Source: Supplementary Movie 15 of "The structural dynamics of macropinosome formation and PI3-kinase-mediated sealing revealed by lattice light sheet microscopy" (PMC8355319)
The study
The authors use lattice light sheet microscopy to film, in 3D, the plasma membrane of living mouse macrophages during ruffling and macropinocytosis (uptake of extracellular fluid into large vesicles), and examine PI3-kinase activity in it.

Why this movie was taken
To compare membrane structure between macrophage types. The cells carry Mem-mNG, mNeonGreen targeted to the plasma membrane by an Lck lipidation sequence. Two renderings of the same volume are shown side by side: left, a light blue isosurface (membrane signal above a threshold); right, volumetric green intensity of, apparently, the same probe. No drug or stimulus is stated. The printed clock runs 00:00 to 07:25 (apparently min:s), about 4.5 s per frame over 100 frames. White lines mark the volume box; no scale bar.

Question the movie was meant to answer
What does the surface of these macrophages look like, and what forms do any membrane protrusions take over time?

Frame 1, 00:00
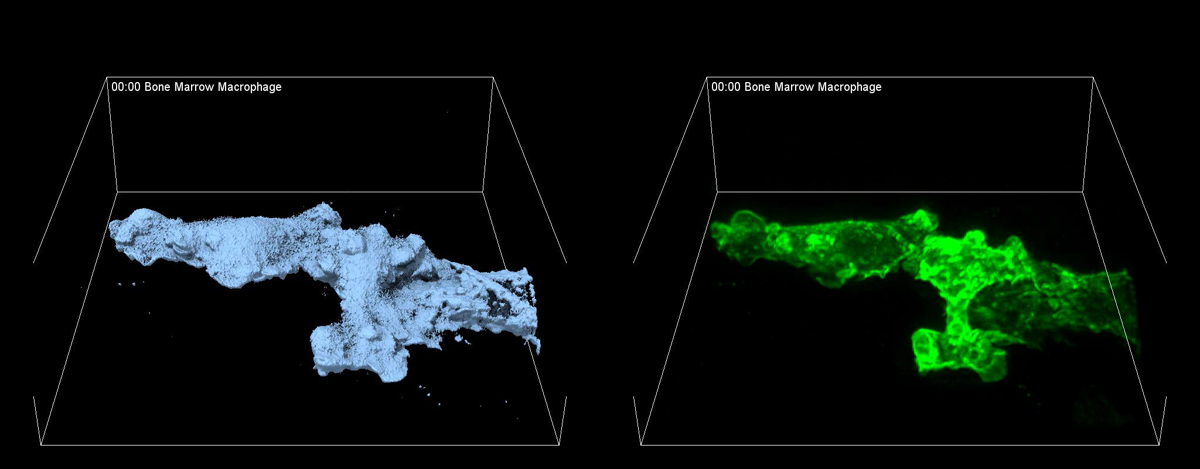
Bone marrow-derived macrophages constantly remodel their surface to crawl, probe and drink. In macrophages generally, Rac-driven branched actin pushes the membrane into sheet-like ruffles. Some of these curl or close into cups that seal off extracellular fluid as macropinosomes, with PI3-kinase lipids helping the cup mature and close. Mem-mNG is anchored in the inner leaflet by its Lck lipid tails, so it reports where membrane is, not actin or PI3-kinase activity, and it should stay on vesicles pinched from the surface. The movie asks what shapes these protrusions take.

At the start, probably three macrophages touch or overlap: a long, spread one, a much brighter one with a narrow neck ending in a lobed foot, and a dimmer one cut off by the volume edge. The brightness difference most likely reflects probe expression. The cells already carry an uneven membrane, with blunt lobes and short, thick folds clustered at the ends and over the bright cell, while the long cell's middle is smoother. Mem-mNG outlines rounded profiles in the bright cell's foot and at the long cell's far tip. These could be macropinosomes, open cups or hollow-looking rounded protrusions such as blebs; a single frame cannot separate them, nor show which folds are advancing.

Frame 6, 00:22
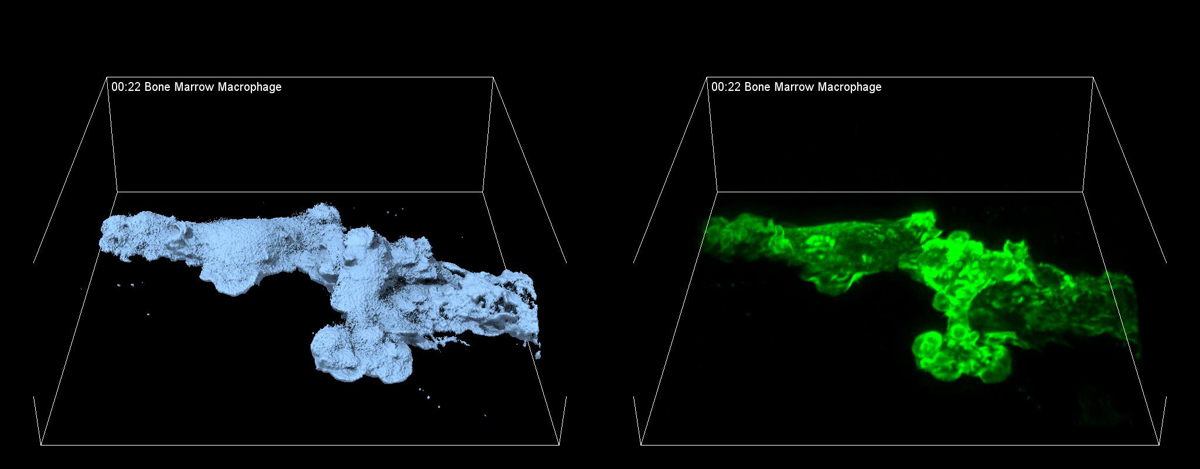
The bright macrophage is reshaping its surface within seconds while its body stays put, so this is local membrane protrusion rather than crawling. Its foot starts angular, with a straight front edge. The side lobe swells by about 00:13, then the front fills out, leaving a cluster of smooth, rounded lobes divided by a cleft. A new bulge also grows and persists on the side of the neck, and knobs enlarge at the shoulder.

Mem-mNG now traces several dim-centred rings in the foot, roughly matching these lobes. That favours at least some rings being outlines of bulging protrusions rather than internal macropinosomes. Pressure-driven blebbing could inflate membrane this fast and this smoothly, but actin-driven ruffles folding over would also fit, and without an actin marker I can't choose.

The long cell pushes a blunt lobe from its flank. Its tip extends slightly as the large rounded profile there gives way to smaller folds; collapse, or closure of a cup, could explain that, but no vesicle is seen moving inward.

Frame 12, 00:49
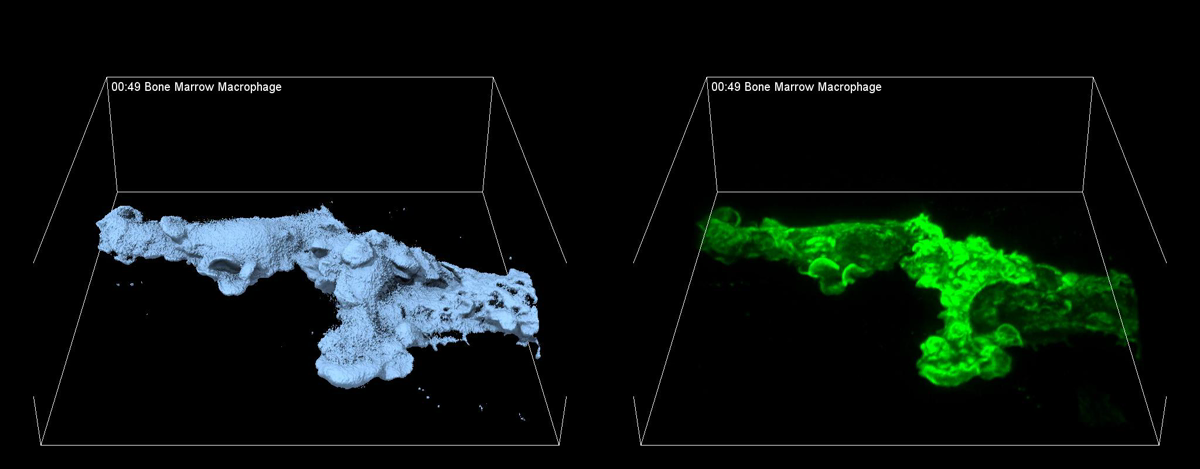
The macrophages are now making thin, curved membrane sheets, which fits actin-driven ruffling better than blebbing for at least some protrusions. On the long cell's flank, the blunt lobe noted earlier opens by about 00:36 into a hollow pocket, with Mem-mNG tracing its curved rim. By 00:49 it is a wide-mouthed cup with a strip of membrane at one side. In macrophages generally, such cups can close around fluid, but this one is still open. A similar curled sheet rises at the long cell's tip.

Beside the bright cell's foot, at the dimmer cell's edge, another hollow fold widens until about 00:36, then narrows and rounds into a knob by 00:49, where Mem-mNG outlines a ring. This is a candidate cup closure, though the sheet may simply have folded over; no separate internal vesicle is visible.

The foot's front lobes merge into a broad lip while its side lobe shrinks, so these forms last only tens of seconds.

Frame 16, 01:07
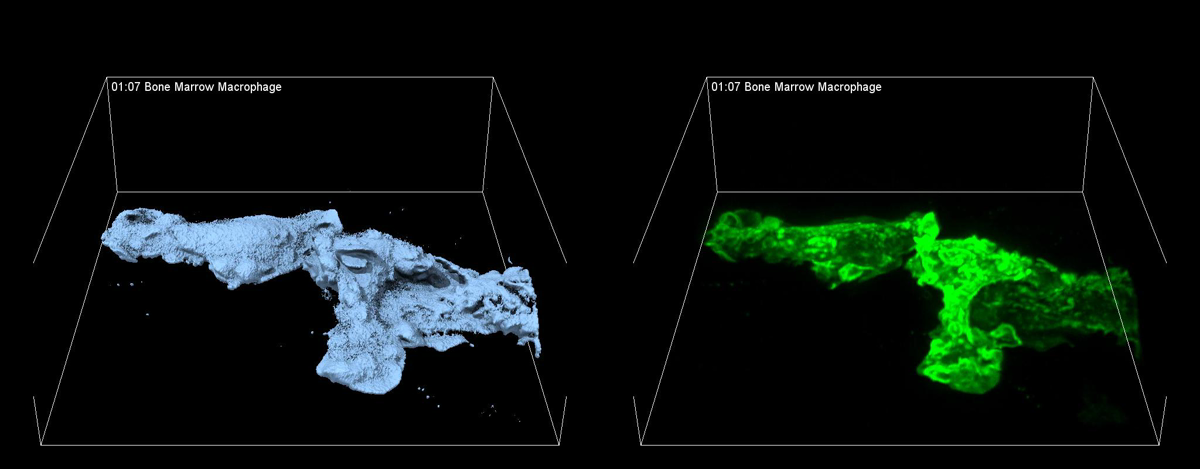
The macrophages keep opening and losing cup-like folds within about 20 seconds, at sites scattered over the surface. On the bright cell's shoulder, a smooth dome dimples by 00:58 and becomes a wide-mouthed hollow with a raised lip and an inner ledge by 01:07. A ruffle curling into a cup fits this best, though the surface rendering could also open a hole where thin membrane falls below threshold. A broad hollow also opens at the long cell's tip.

The long cell's flank cup does the reverse: its mouth narrows to a slit, then disappears into a low swelling, so it may have sealed around fluid or collapsed back. The strip beside it curls over, and from 00:58 Mem-mNG traces it as a bright, angular loop that is still there at 01:07. A rolled sheet seen edge-on would look like this as readily as a vesicle would, and the cup itself leaves only crumpled folds.

The knob beside the foot is hollow again from 00:58, its Mem-mNG ring now an angular loop, so the closure I suggested earlier looks unlikely. The foot's lobes meanwhile flatten into a broad, angular leading edge, probably by actin-driven spreading.

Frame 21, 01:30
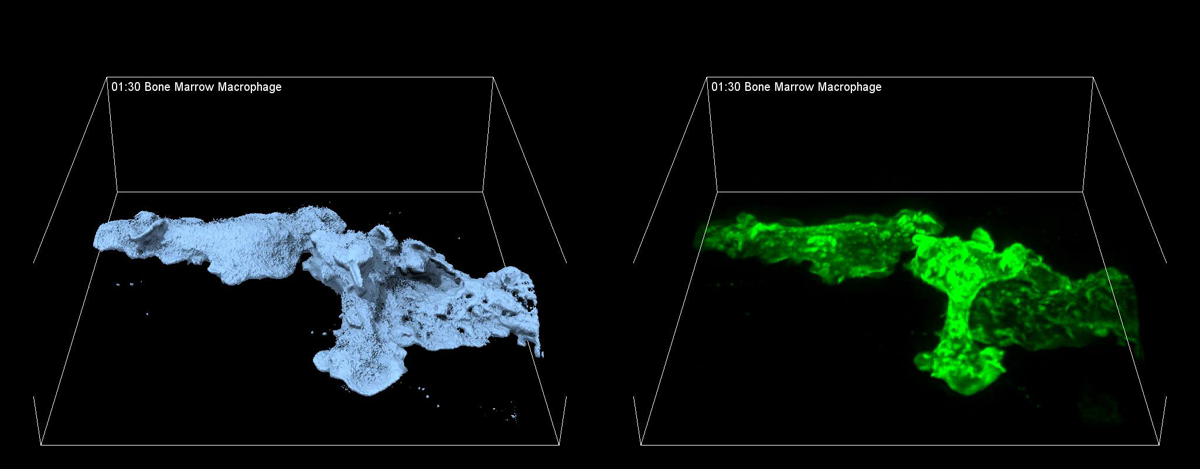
The bright macrophage's shoulder cup closes or folds away over about 20 seconds, showing how briefly these sheets hold their shape. Its upper lip comes to overhang the mouth by 01:16 while the inner ledge becomes a ridge running down toward the neck. The opening then shortens, and by 01:30 only a crumpled fold and the ridge remain. Actin-driven lips meeting around fluid would fit, but so would a ruffle collapsing onto the cell. Mem-mNG is too crowded there to reveal a sealed vesicle. Meanwhile a new knob rises on top of the same cell and becomes hollow by about 01:21, so protrusion continues nearby.

The long cell's tip hollow flattens as the tip extends into a smooth, tapered lobe, leaving a curled ridge behind it, which probably means membrane and actin there shift from cupping to spreading. On its flank, the Mem-mNG loop flattens from about 01:20 and is a faint line by 01:30, which favours a curled sheet folding back over a vesicle. The foot regrows a rounded side lobe. Beside it, the other Mem-mNG loop shrinks away with no vesicle seen, so that fold probably collapsed too.

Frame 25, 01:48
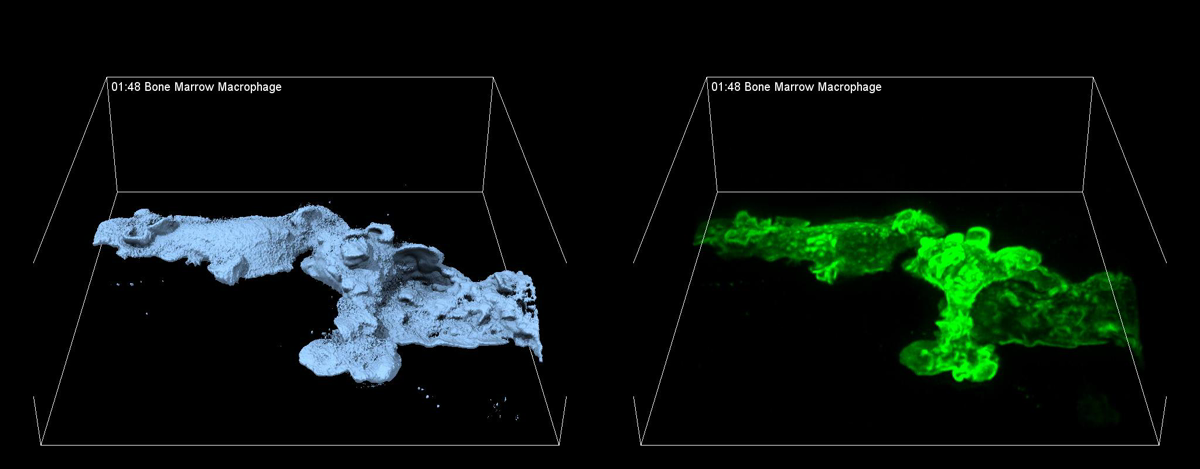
The bright macrophage raises its largest sheet yet: on its far side, a small hollow fold widens by 01:39 into a thin, shell-like canopy that still overhangs an open cavity at 01:48. It carries the bright cell's strong Mem-mNG signal, so it probably belongs to that cell rather than the dimmer neighbour below. So broad and thin a curved sheet fits branched-actin ruffling better than blebbing, and it could become a large cup, but it has not closed.

The long cell starts two new ruffles at the same time. On its flank, where the earlier cup vanished, a small fold with strong Mem-mNG signal appears at 01:39 and thickens into a pleated flap by 01:48. At its tip, the curled ridge bends round on itself and borders a small pit by 01:48, the shape of an early cup.

On the bright cell's shoulder, the ridge splits into several folds by 01:39 and sinks to low lumps without leaving a vesicle, so collapse is at least as likely as uptake. The foot's side lobe extends steadily while its pointed front draws back and rounds up, perhaps as actin assembly or cortical pressure is redirected within the foot.

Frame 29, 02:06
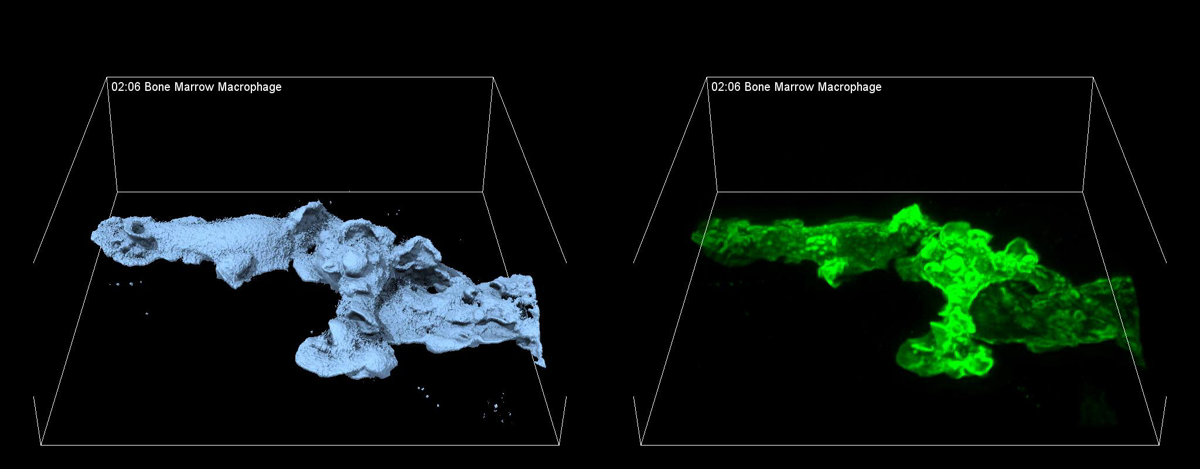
The long macrophage completes the clearest round cup so far, while the bright macrophage's canopy folds in on itself. At the long cell's tip, the curled ridge closes into a full circular rim by 01:52, and its mouth stays open to 02:06 above a deep hollow. Branched actin all round the rim would hold such a shape, and in macrophages generally circular cups like this are the ones that can pinch shut. Its flank flap meanwhile thickens into a pleated, strongly labelled fold.

The bright cell's canopy shortens and curls downward from about 01:57, and by 02:06 it is a narrower, pleated hood over a still-open cavity. Loss of actin support or contraction at the rim would fit: in RAW 264.7 macrophages, switching off Rac1 makes raised ruffles fold over [PMC8042924]. The hood could still enclose a smaller volume of fluid, but no sealing is visible.

Nearby, the blocky knob rounds into a smooth dome by 01:57 and holds its shape, either as a pressure-driven bulge or over a sealed compartment; Mem-mNG rings there are too crowded to decide. Angular folds on the neck sharpen into an upright fin and a small cup. A strongly labelled sheet rises to a peak where the long and bright cells meet, and the dimmer cell extends a flat lip along its edge, probably lamellipodial spreading.

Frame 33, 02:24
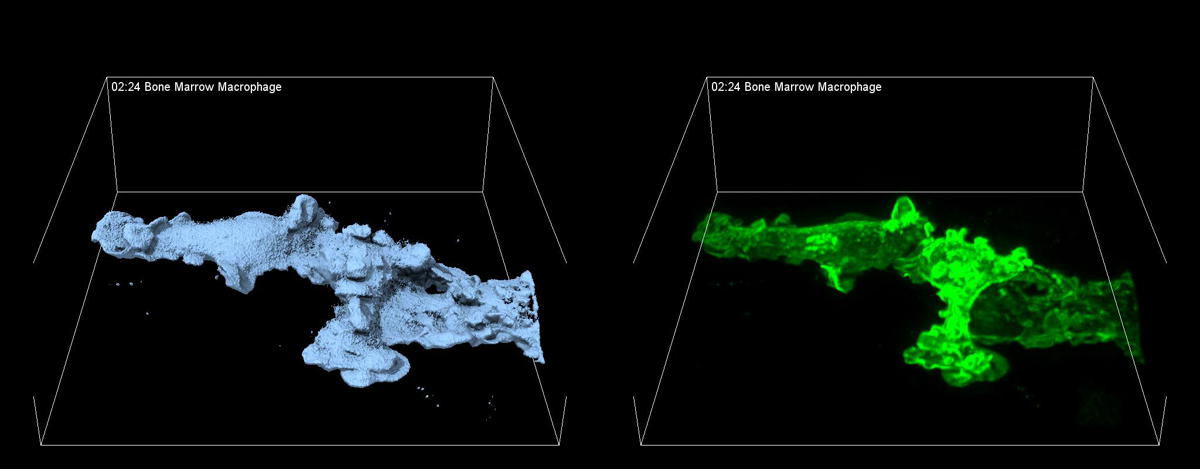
The macrophages' raised sheets and cups are now mostly folding down or shutting, so large ruffles fail or close within about 20 seconds while new ones start elsewhere. The bright cell's pleated hood droops over its cavity by 02:15 and ends as a thick, blunt lump with no visible opening. It may hold trapped fluid, but Mem-mNG shows only crowded bright folds, so collapse fits at least as well. The lip behind the dome flattens into a shelf and breaks into knobs, and the dome sags into an angular block, so it was a transient bulge. On the neck, the small cup narrows into an upright ridge as the fin below sinks into the foot.

The long cell's round tip cup narrows by 02:15 and is replaced by a smooth swelling by 02:24. A raised swelling in place of the mouth is what a closed cup would leave, but the weak Mem-mNG signal there shows no separate ring.

Protrusion in the foot swaps sides: the rounded outer lobe draws back and crumples, while a lobe with a raised rim spreads toward the dimmer cell, probably as actin assembly shifts. Where the long and bright cells meet, the peaked sheet curls into a tall, rounded lobe that Mem-mNG outlines as a loop, consistent with a curled sheet or hollow protrusion.

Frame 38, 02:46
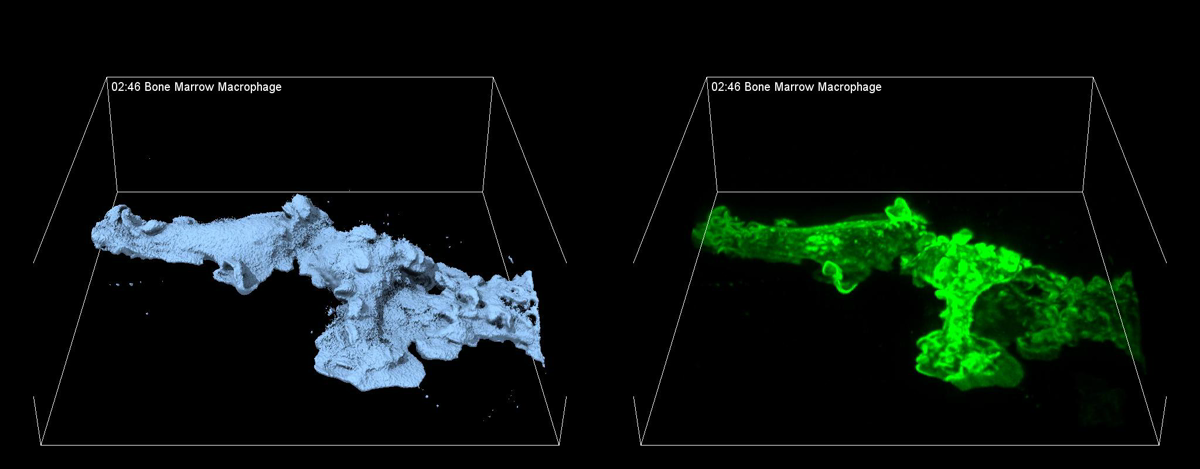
The bright macrophage's foot switches from lobes and folds to flat spreading. Its lobe beside the dimmer cell loses the raised rim and widens steadily into a smooth apron with a nearly straight front, while the outer lobe rounds off and is absorbed. Mem-mNG is dim in the apron and strong in the folds behind it, as expected if this is a thin lamellipodium pushed by branched actin along the substrate, with ruffles left to its rear. Pressure-driven blebbing would not readily make so flat a sheet.

Higher on that cell, the blunt lump left by the hood now shows a hollow interior: from 02:28 to 02:41 Mem-mNG outlines it as bright, closed loops with dim centres, and by 02:46 these have tightened into a smaller, crumpled mass. Fluid may have been trapped as the hood came down, but a folded double sheet being pressed flat would look similar. The blocky dome shrinks to a small nub.

The long cell's flank fold, raised nearly a minute ago, thins and curls outward: Mem-mNG brightens along a hooked rim that becomes an open loop by 02:42, so one ruffle can stay active far longer than most here. The dimmer cell's flat lip breaks up into a rounded lobe and crumpled folds, probably as its edge loses actin support.

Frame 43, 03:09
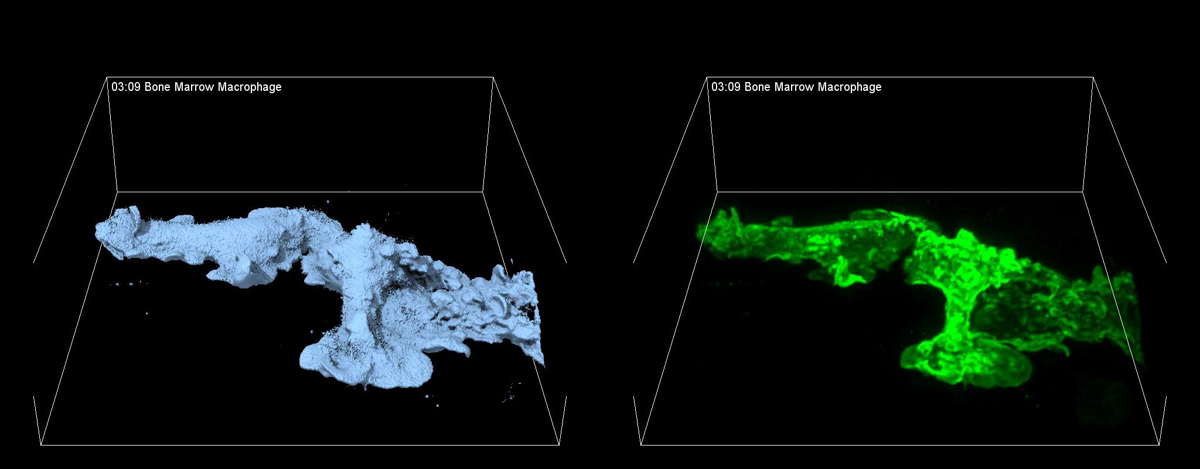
The bright macrophage's foot now spreads at both ends, supporting the lamellipodium reading. The apron keeps its smooth surface and dim Mem-mNG while its edge advances toward the dimmer cell and rounds, nearly closing the notch between them. From about 02:55 the opposite side, which had just retracted, pushes out a blunt lobe. A curved rim behind it borders a shallow hollow at 03:00-03:04, then largely flattens by 03:09. Actin assembly probably now drives both sides rather than alternating between them.

The neck sheds its side knob by 02:55, while the ridge at its base thickens into a raised flap and then blends into a smoother column. The tall lobe where the long and bright cells meet shrinks steadily and is gone by about 03:00. The long cell's hooked flank sheet folds into crumpled, bright membrane by 03:09. No inward-moving vesicle is resolved at either site, so collapse is favoured, though a small sealed cup could be missed. At the long cell's tip, membrane rises into upright folds, so ruffling resumes there.

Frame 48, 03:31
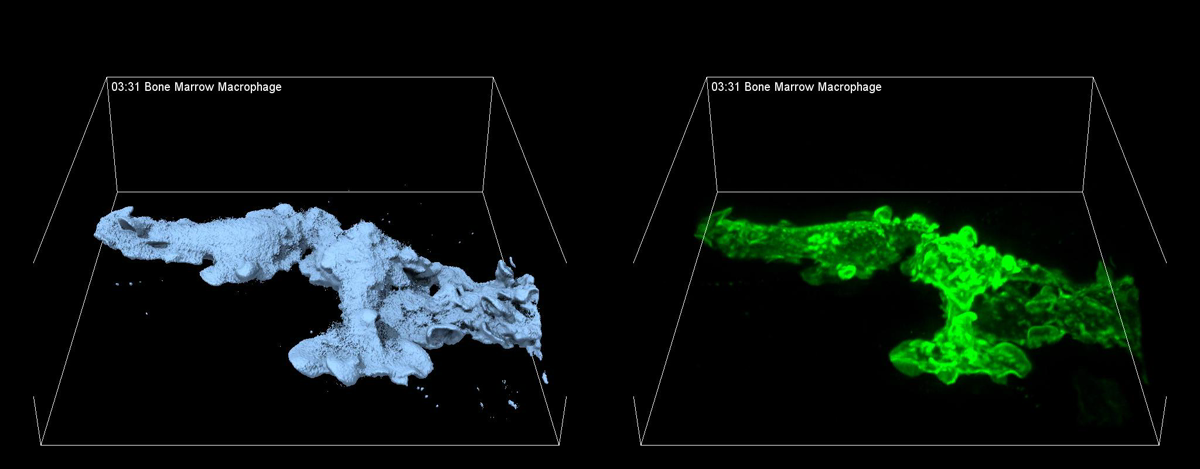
The long macrophage gives the best candidate for a sealed macropinosome so far. At its flank, the crumpled remains of the hooked sheet tighten into a loop by 03:22 and a compact, strongly labelled ring that persists to 03:31, while the surface there rounds into smooth lobes with no obvious mouth. This weakens my earlier preference for collapse, but a hollow protrusion would look similar and the ring has not moved inward. At the tip, upright folds sink as a hollow opens, either a new cup or membrane too thin for the surface threshold.

The bright cell's foot keeps extending outward, but its apron stalls: its front scallops and Mem-mNG sharpens along its rim, probably as the lamellipodium lifts or folds. A rounded ruffle replaces the foot's shallow hollow. At the neck base, a blocky flap rises by 03:22, overhanging a recess, then shrinks to a knob. The dimmer cell's flat lip curls into an open cup by 03:31, so spreading edges can turn into cups.

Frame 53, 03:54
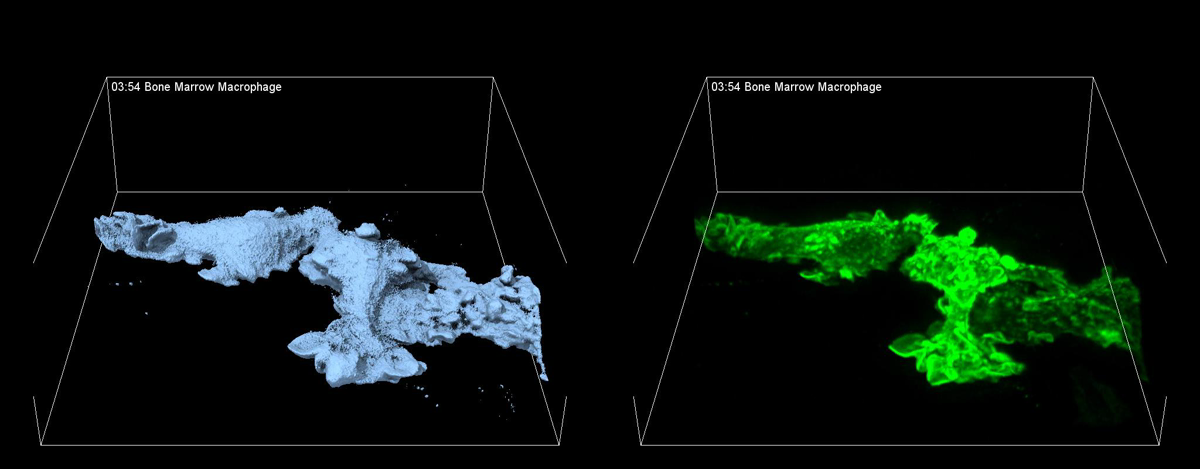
The long macrophage's flank ring shrinks without moving inward, which weakens its case as a sealed macropinosome. Its dim centre fills in within about 10 seconds, leaving a compact, strongly labelled spot by 03:40 that stays to 03:54 as the lobe above it sinks. In bone marrow-derived macrophages, macropinosomes take roughly 10 minutes to shrink to a fifth of their volume [PMC9203271], so a fold or unsealed pocket collapsing fits this speed better. Beside it, a separate thin lip with a bright rim pushes out from 03:40. At that cell's tip, the hollow deepens into a rounded cup with a raised rim, which suggests a real cup rather than a threshold gap.

The dimmer cell's cup narrows from 03:40 to a slit and has almost gone by 03:54. Its Mem-mNG loop fades with it, favouring collapse, though a small vesicle could be lost in this weak signal.

The bright cell's foot stops spreading flat. Its apron narrows to a pointed, folded lobe, and its outer lobe becomes undercut and separated by a cleft, with Mem-mNG tracing many folds. Probably the lamellipodium is losing its grip on the substrate and its membrane is being thrown back into ruffles. The neck knob sinks, while an undercut cap rises on top of the cell by 03:45 and persists.

